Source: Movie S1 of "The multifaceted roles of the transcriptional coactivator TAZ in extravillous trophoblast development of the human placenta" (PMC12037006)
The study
The authors reduce or block TAZ, a coactivator of the HIPPO pathway, in several human trophoblast models (stem cells, organoids, primary cells, villous explants, choriocarcinoma cells) and test what it does in extravillous trophoblasts (EVTs), the invasive cells of the placenta.

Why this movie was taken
It is the control condition of a live imaging experiment with TAZ knock-down. Trophoblast stem cells derived from first-trimester human placenta are grown in 2D on fibronectin, placed under EVT differentiation conditions (the WNT activator CHIR99021 is left out of the medium) and treated with non-targeting control siRNAs, so TAZ is not targeted. Single panel, greyscale transmitted light (phase-contrast-like appearance), with no fluorescent marker described. Imaging on a Lionheart FX automated microscope starts after day 3 of differentiation and lasts 49 h. The yellow clock runs from 0:00 to 49:00 (hours:minutes); about 99 distinct frames suggest roughly one every 30 min (inferred). Scale bar 1000 µm.

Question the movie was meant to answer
How do control cells under EVT differentiation conditions behave over two days, in shape, movement and arrangement, as a reference for TAZ siRNA-treated cells?

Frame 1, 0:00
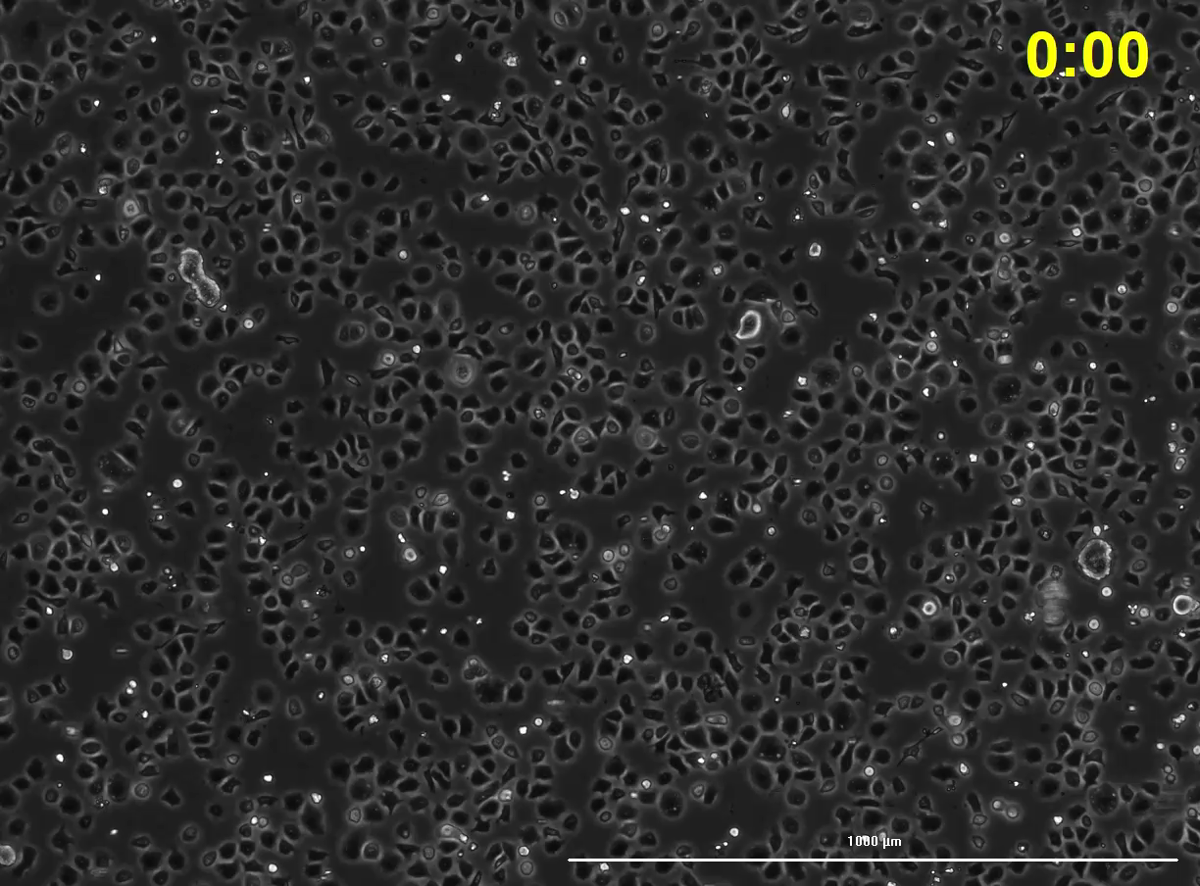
These are human trophoblast stem cells, counterparts of the placenta's proliferative cytotrophoblasts, three days into becoming extravillous trophoblasts (EVTs). In the placenta, canonical WNT activity keeps villous progenitors cycling, whereas the first part of the columns that anchor the villi grows without it; WNT signalling returns as column cells become EVTs (PMC9106601). Farther out in the columns, cells leave the cell cycle, exchange epithelial contacts and integrins for an invasive set, and migrate into the uterine lining to remodel its arteries. Here, omitting CHIR99021 removes the added WNT stimulus that holds stem cells in self-renewal, and fibronectin offers a matrix for integrin grip. TAZ, which works with TEAD factors in the nucleus when HIPPO signalling is low, is left intact by the control siRNA, so these cells set the reference for knock-down.

The population still looks largely epithelial. Most cells are compact and polygonal, joined in small islands and cords with bare fibronectin between them, which leaves room to spread or migrate. A minority are spindle-shaped or angular, perhaps early EVT-like cells, and scattered larger, flatter cells may be further differentiated, polyploid or fused. Bright round cells are weakly attached, dividing or dying; one frame cannot separate these. The few large refractile bodies are probably cell aggregates. Without markers, shape alone cannot establish EVT identity, and movement cannot yet be judged.

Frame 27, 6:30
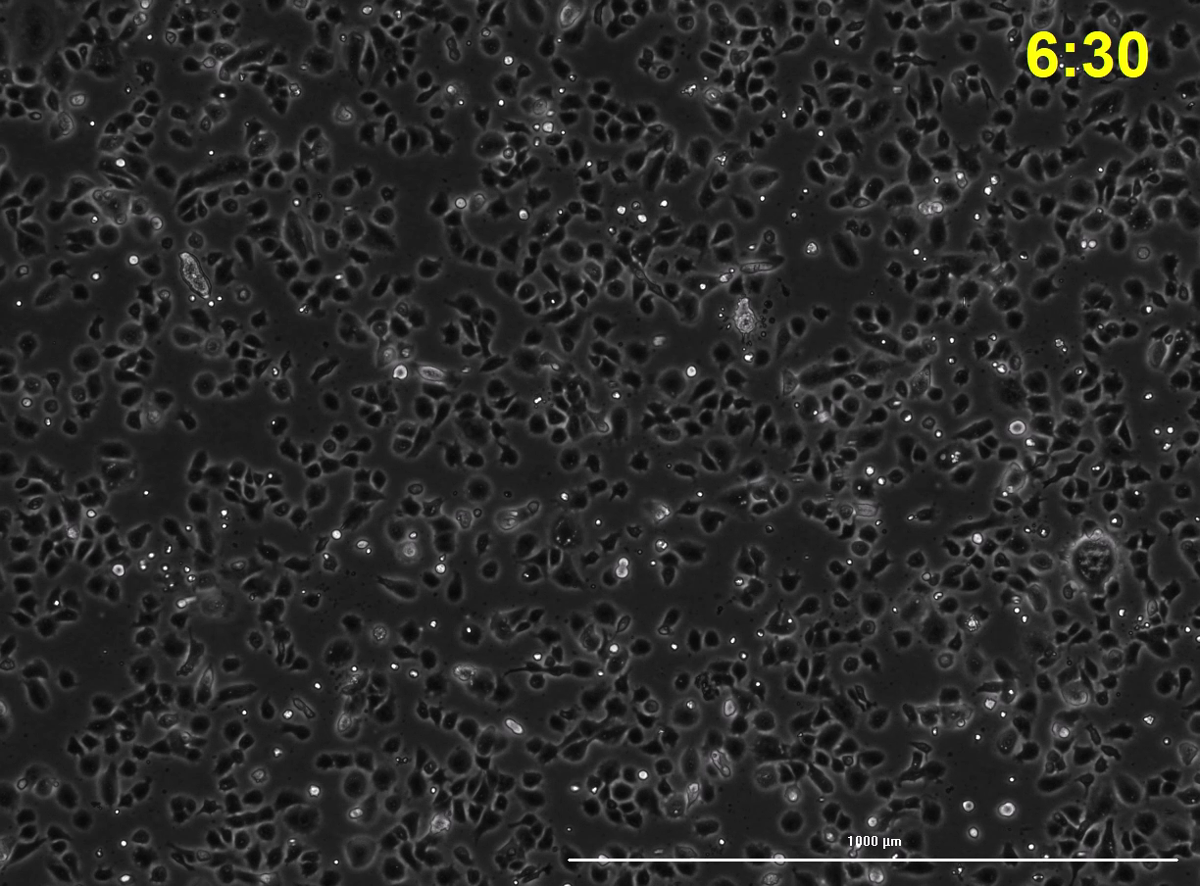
The trophoblasts are beginning to loosen their epithelial arrangement and become polarised, though most remain compact. Islands and cords have changed shape and neighbours have shifted, so cells are moving locally, without a shared direction or a front. More cells are now elongated or tapered, and some long cells lie side by side where polygonal cells sat before. This fits weaker cadherin contacts and integrin-actin traction on fibronectin, as expected early in EVT differentiation, but ordinary spreading and crawling could look similar.

The large bodies do not share one fate. One near the right edge broadens steadily, mostly in the first three hours, then its bright rim dims and granular contents show: probably an aggregate or giant, perhaps multinucleate, cell flattening onto the matrix. The central one loses its smooth outline and ends ragged with debris around it, suggesting death; the left one narrows. My earlier label of "aggregates" was therefore too simple.

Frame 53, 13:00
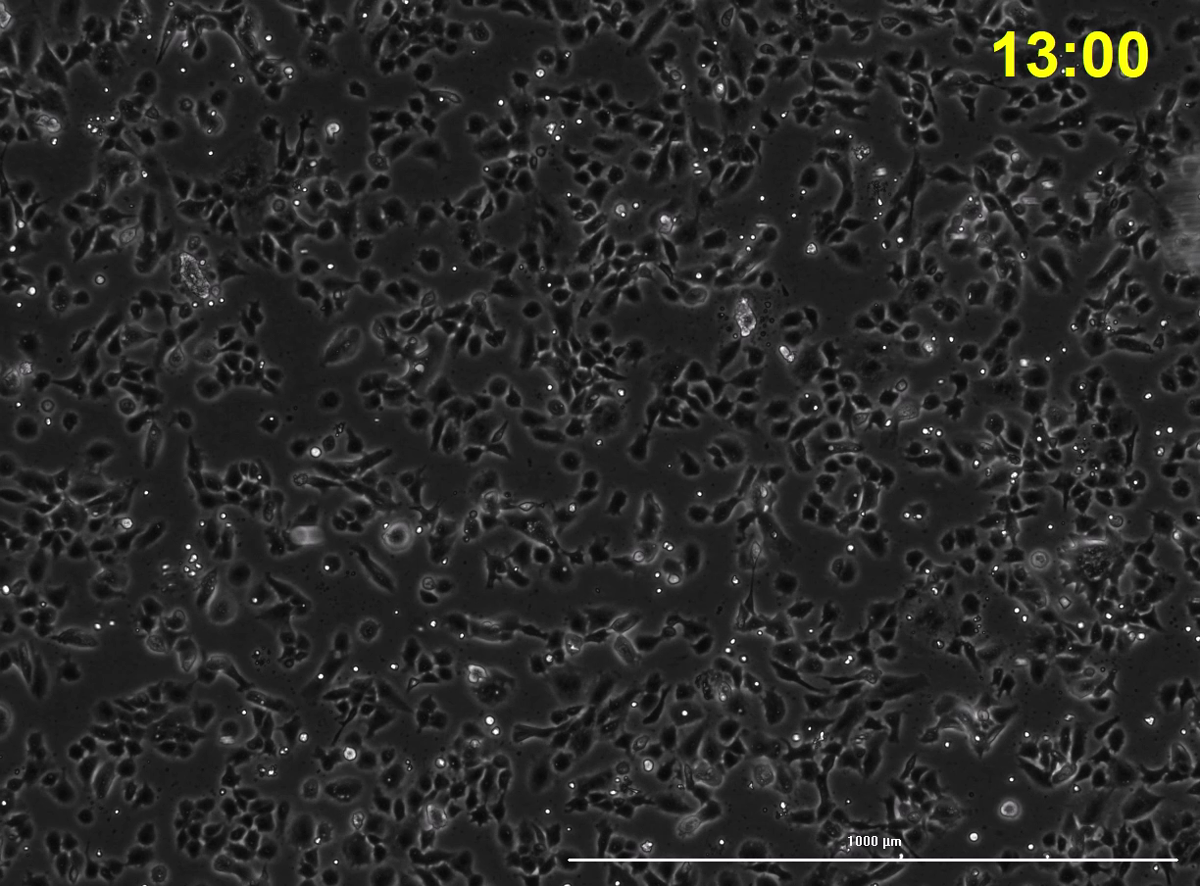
The trophoblasts are polarising further, and the change has become a population trend, although compact islands persist. Many more cells are now spindle-shaped or carry several tapered processes, and neighbouring long cells form strands around clearer patches of bare fibronectin. Near the upper right, these shapes become prominent from about 9:30. Individual cells probably extend actin-driven protrusions, grip fibronectin through integrins and pull, while the contacts they retain draw neighbours into strands. That suggests partial loosening rather than full scattering, consistent with early EVT differentiation. Local crowding or traction could also align cells, and there is still no common direction of movement.

The large body near the right edge keeps flattening: its bright rim shrinks to the upper border, while short spikes radiate from its lower edge between neighbouring cells. Spikes of this kind are expected where a spreading edge grips matrix, so spreading is now more likely than disintegration. The left body, which had narrowed, turns slightly broader and granular, perhaps breaking down. The central one stays in place without spreading, so its death remains plausible but unproven.

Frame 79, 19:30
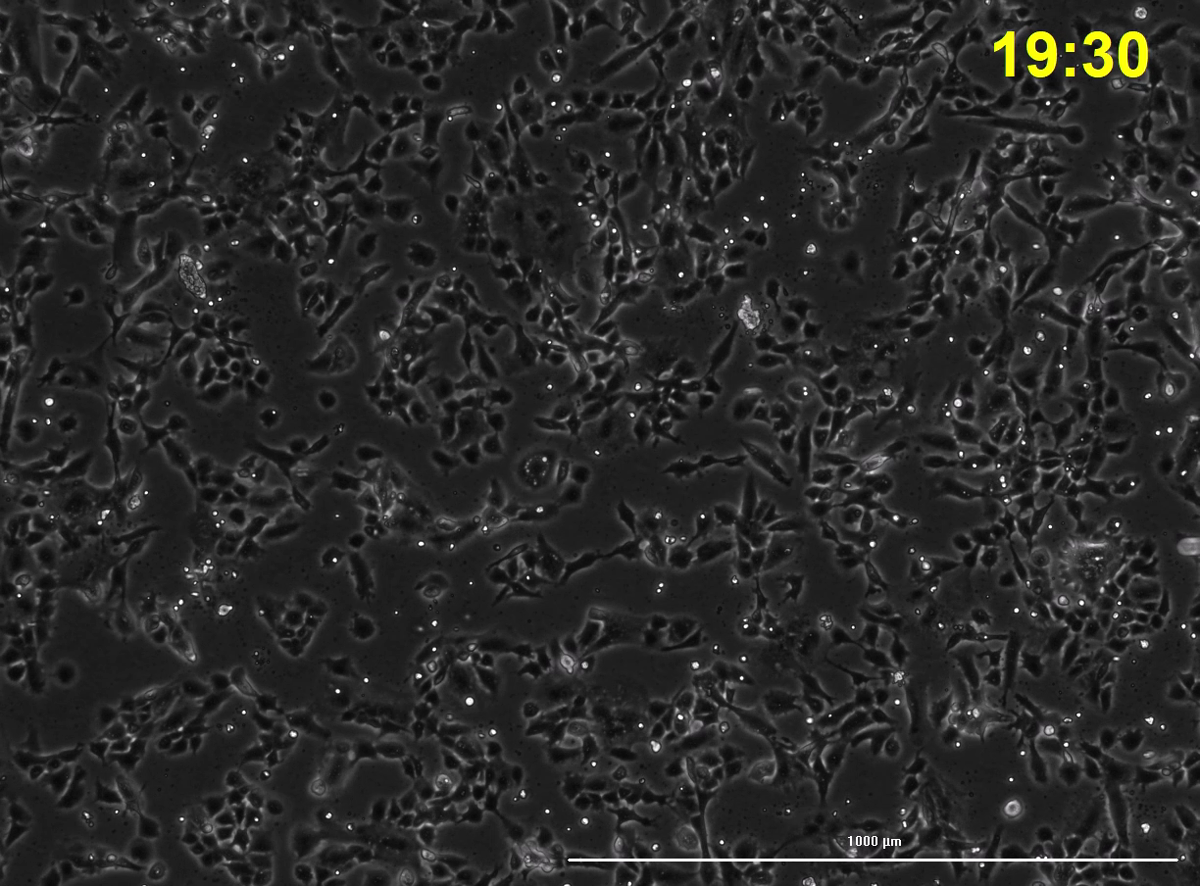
The trophoblasts are moving from local polarisation to a connected, mesenchymal-looking network, most strongly on the right side of the field. There, short angular cells lengthen into spindles with tapered ends, and between about 16:00 and 18:30 they extend across a bare gap to link two groups. One process or chain near the upper right now spans roughly 200 µm; whether it is a single cell cannot be resolved. Cells probably push out actin-based protrusions, anchor them to fibronectin and release their rear slowly, so bodies stretch while end-to-end contacts hold. In many adherent cells, such spreading and tension favour nuclear YAP/TAZ, so intact TAZ might support this state, but its activity is not shown here.

Progress is uneven: tight polygonal islands persist at lower left, suggesting asynchronous differentiation or crowding. Strand orientation varies, so there is still no common direction of migration.

The left granular body has become a narrower, well-outlined oval, which weakens my suggestion that it was breaking down.

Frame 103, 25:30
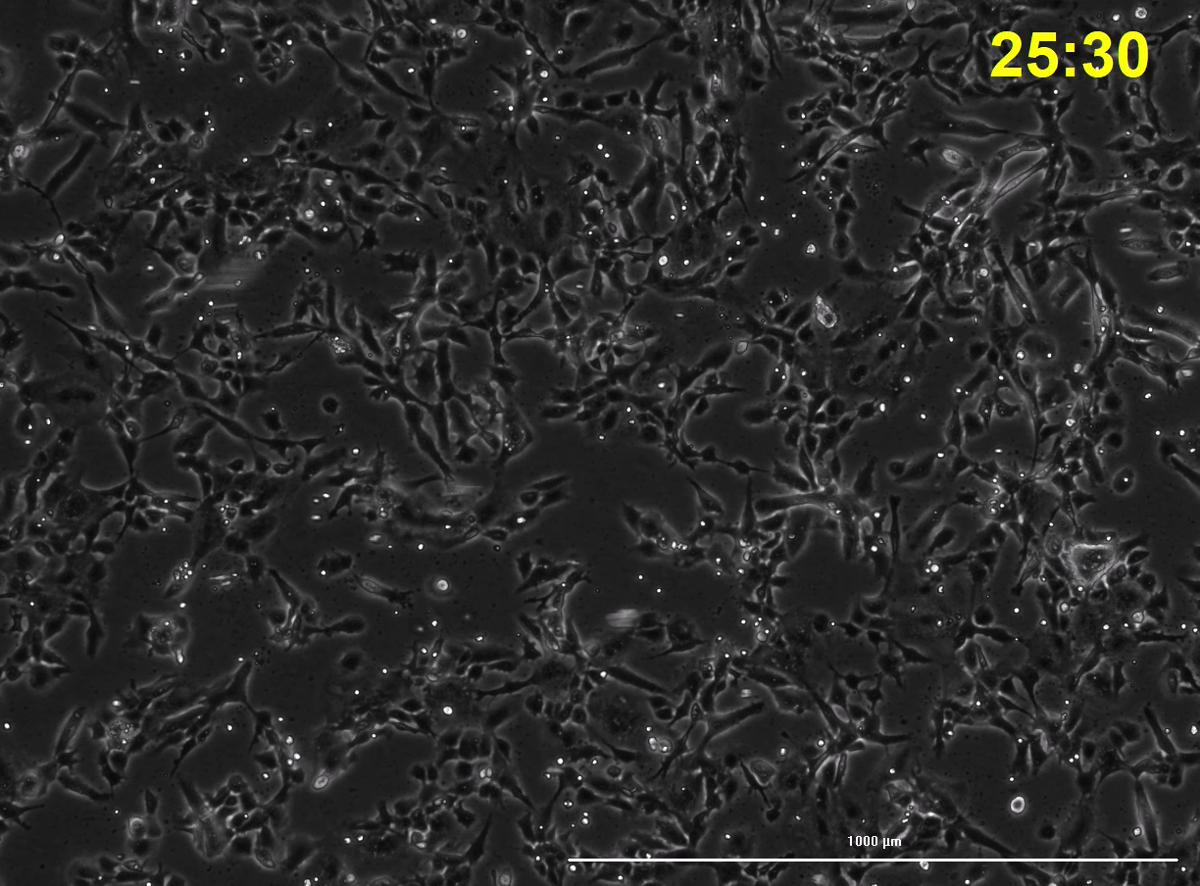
The trophoblasts now pull on one another as a tensioned network, and elongation has become similar across the field. The upper right had been ahead by a modest margin near 19:30, while the lower left has caught up: several polygonal islands there give way to spindles and long strands. A few compact cells remain on both sides, so the difference looks like local asynchrony more than a block.

From about 22:30, long cells at upper right gather into a parallel bundle with bright edges, suggesting thicker, taut or partly lifted bodies. Elsewhere cells radiate from shared nodes, and the central chain separates as a bare gap opens. Actomyosin contraction transmitted through remaining contacts probably gathers cells and breaks weak links, though independent crawling could do the same. Movement still has no common direction.

Right of centre, a very flat, granular area about 120 µm across holds two or three dark, nucleus-like centres. It may be a giant or fused trophoblast; EVTs are often polyploid (PMC8446284), but overlapping flat cells could look alike.

The granular patch near the right edge regains a bright, angular border, perhaps as neighbours pull or pile up around it. The central body smears at 24:30, then sits roughly 120 µm away, so it has probably detached. The left one also smears, suggesting loose attachment of these two bodies.

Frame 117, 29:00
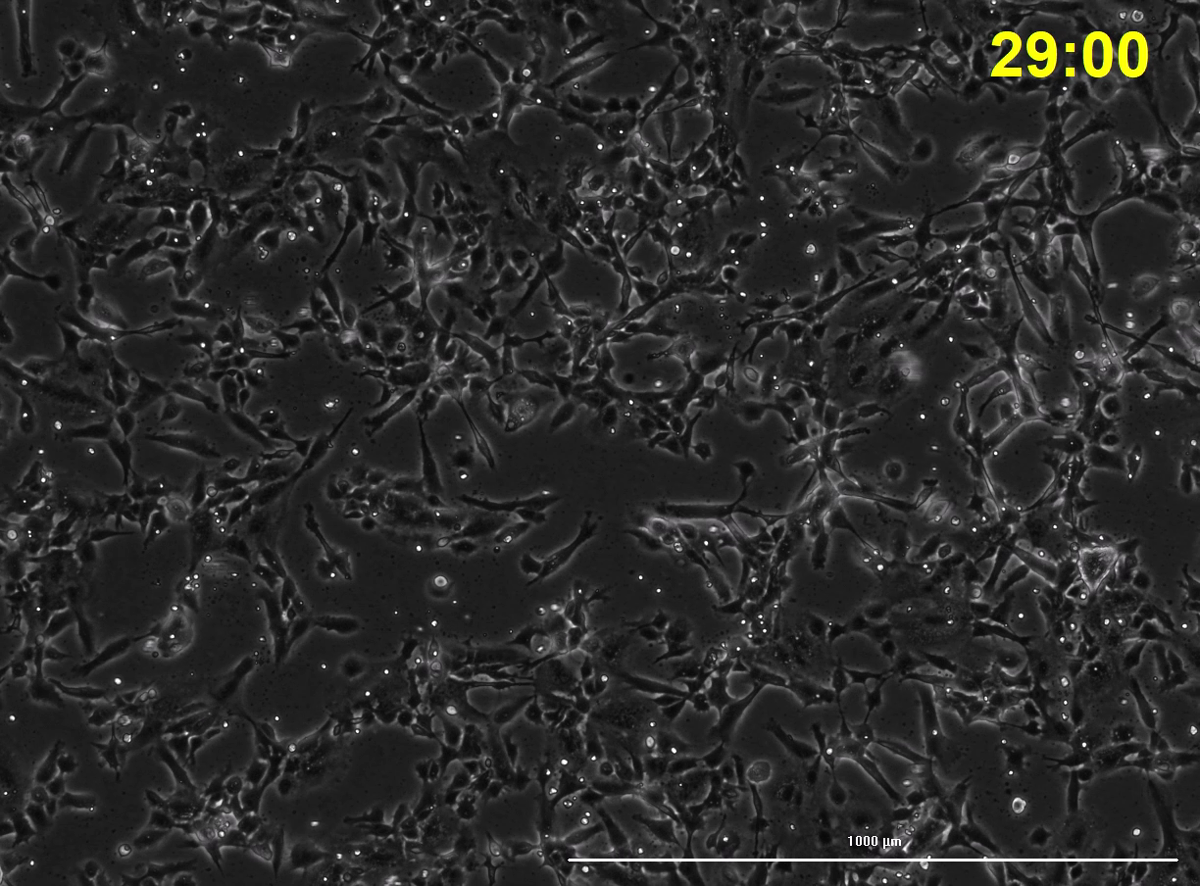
The trophoblasts are remodelling their network rather than simply tightening it: strands disperse, re-link and enclose bare fibronectin. The bright-edged bundle at upper right was transient. From about 26:30 its cells lose their bright rims and spread out, and by 28:30 long tapered cells fan from it toward the centre, probably re-gripping the matrix as contacts within the bundle loosen. Beside it, cells now frame bare spaces with smooth, inward-curving edges, as expected when contractile cells pull between fixed adhesion points, though tension is inferred from shape alone.

Elsewhere links fail. The central gap widens, leaving a group of elongated cells almost isolated, and a long strand on the left breaks up while another lengthens nearby. Contacts therefore seem to turn over within hours, a plausible intermediate between epithelial cohesion and independent migration, still without a shared direction.

The central body stays put until 28:30, then lies blurred roughly 150 µm away, supporting weak attachment. The right-hand patch keeps its angular border, now nearly triangular, consistent with neighbours pulling at its corners.

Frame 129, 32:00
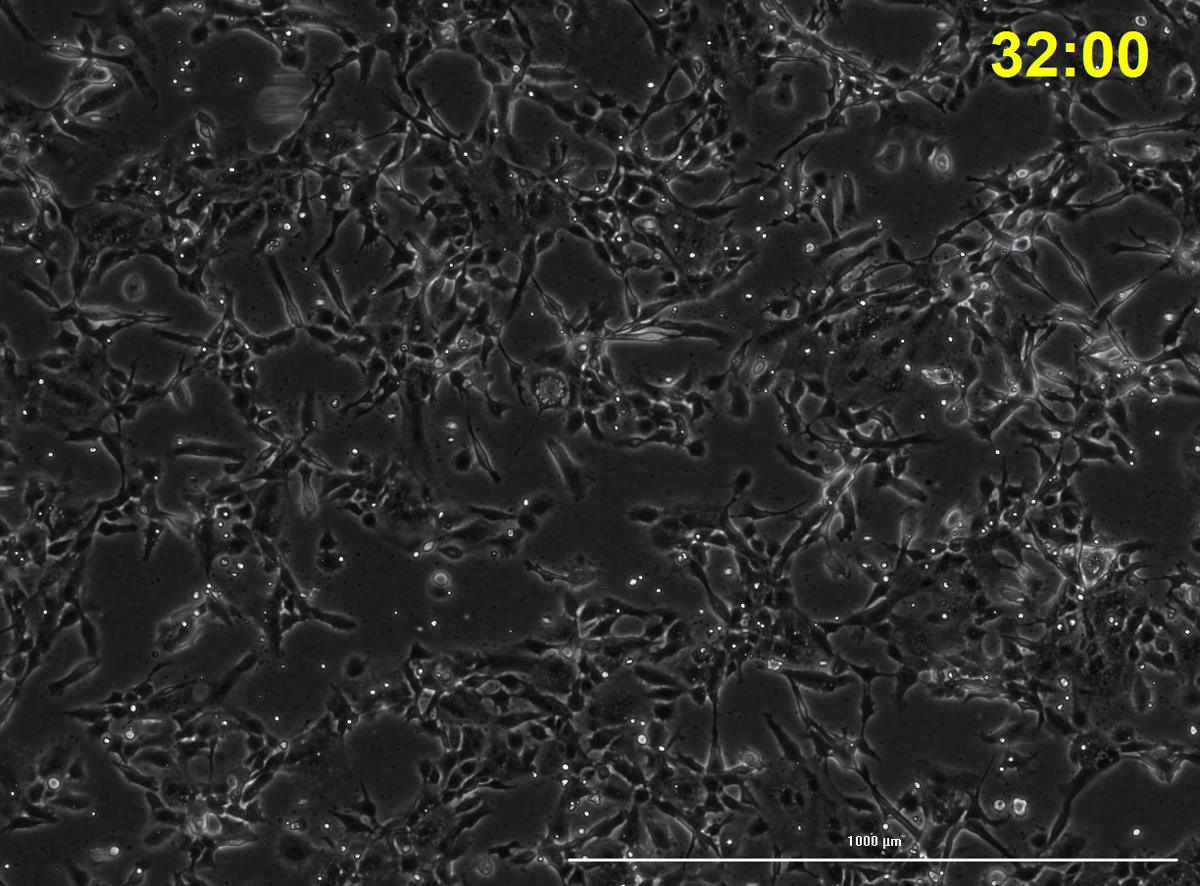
The trophoblasts keep breaking and rebuilding their network, and some now leave it as single cells. On the right, the cells that framed a bare space lose that enclosure by about 30:30, while a nearby node, whose cells radiated outward at 29:00, draws into a narrow, bright-edged bundle by 31:30 that still holds at 32:00. A similar bundle forms along a gap in the upper centre. Thus bundles recur at new sites as older links fail, probably through actomyosin pulling on shared contacts, with cells gathering or letting go depending on local adhesion.

From about 30:30, a broad-tipped cell reaches from the upper group into the central gap. By 31:30 its body extends far into the gap while a long, thin tail still ties it to the group; at 32:00 the tail is gone and the cell lies free, about 110 µm long. Slow advance and abrupt rear release fit self-driven crawling on fibronectin with weakened cell-cell contacts, as expected of EVTs. There is still no shared direction.

The triangular patch persists. The displaced central body settles nearby with a sharp outline from 29:30, so it may have re-attached.

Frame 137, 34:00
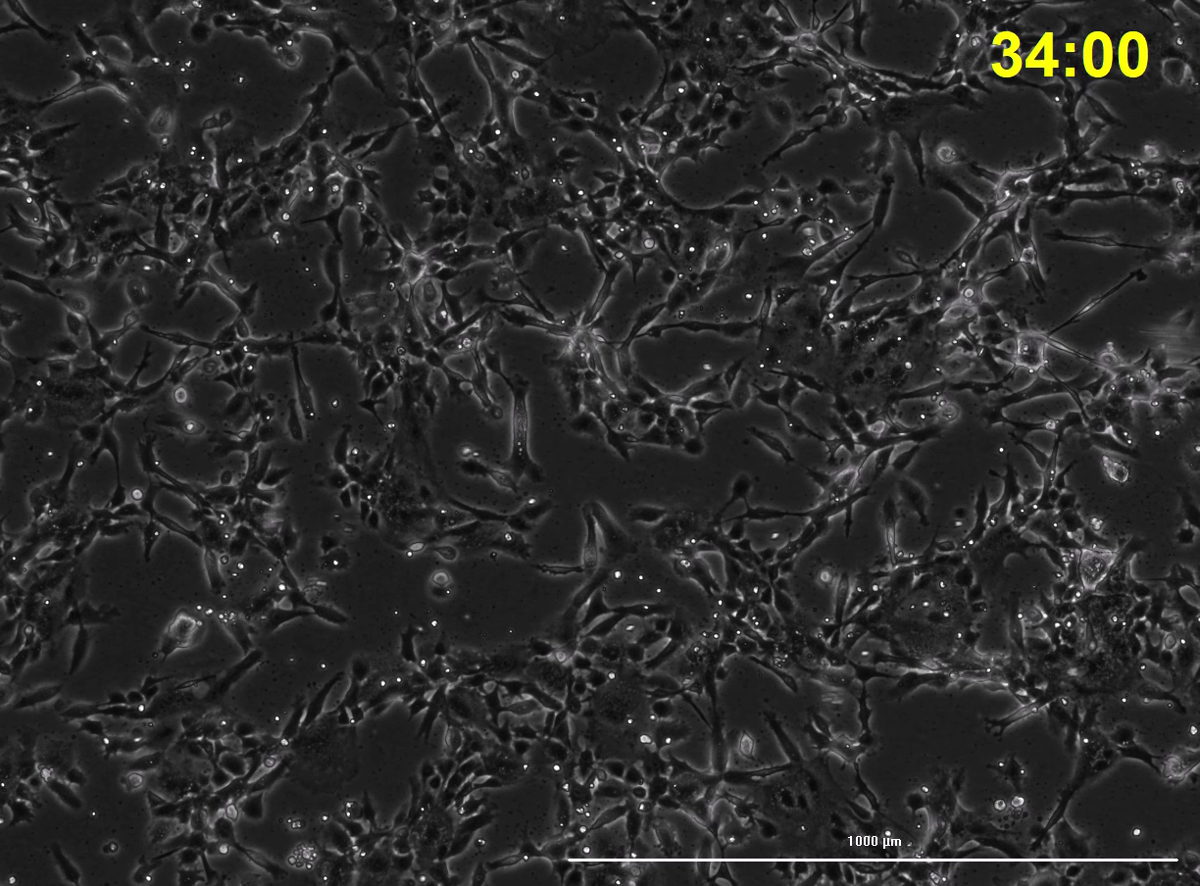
The trophoblasts continue to exchange neighbours, and two now cross the central gap from opposite sides. The cell that broke free of the upper group moves steadily away from it, about 120 µm in two hours. Meanwhile a rounded, granular cell beside the lower group pushes a process upward from about 33:00, and by 34:00 the two lie side by side. Both movements suggest self-driven migration, probably by integrin-actin traction on fibronectin, and the opposite headings argue against a shared pull or a common cue.

On the right, the bright-edged bundle loosens: cells fan from it by 33:00, although a bright core remains. Nearer the right edge, one cell then stretches into bare space, its broadened tip advancing roughly 70 µm in an hour while a thin process stays joined to a compact node that tightens from 33:30. The upper-central bundle likewise becomes a node whose arms frame rounded spaces. Protrusion and contraction probably act side by side; direction still varies.

The triangular patch persists, but the central body has left its site, so any re-attachment was weak or temporary.

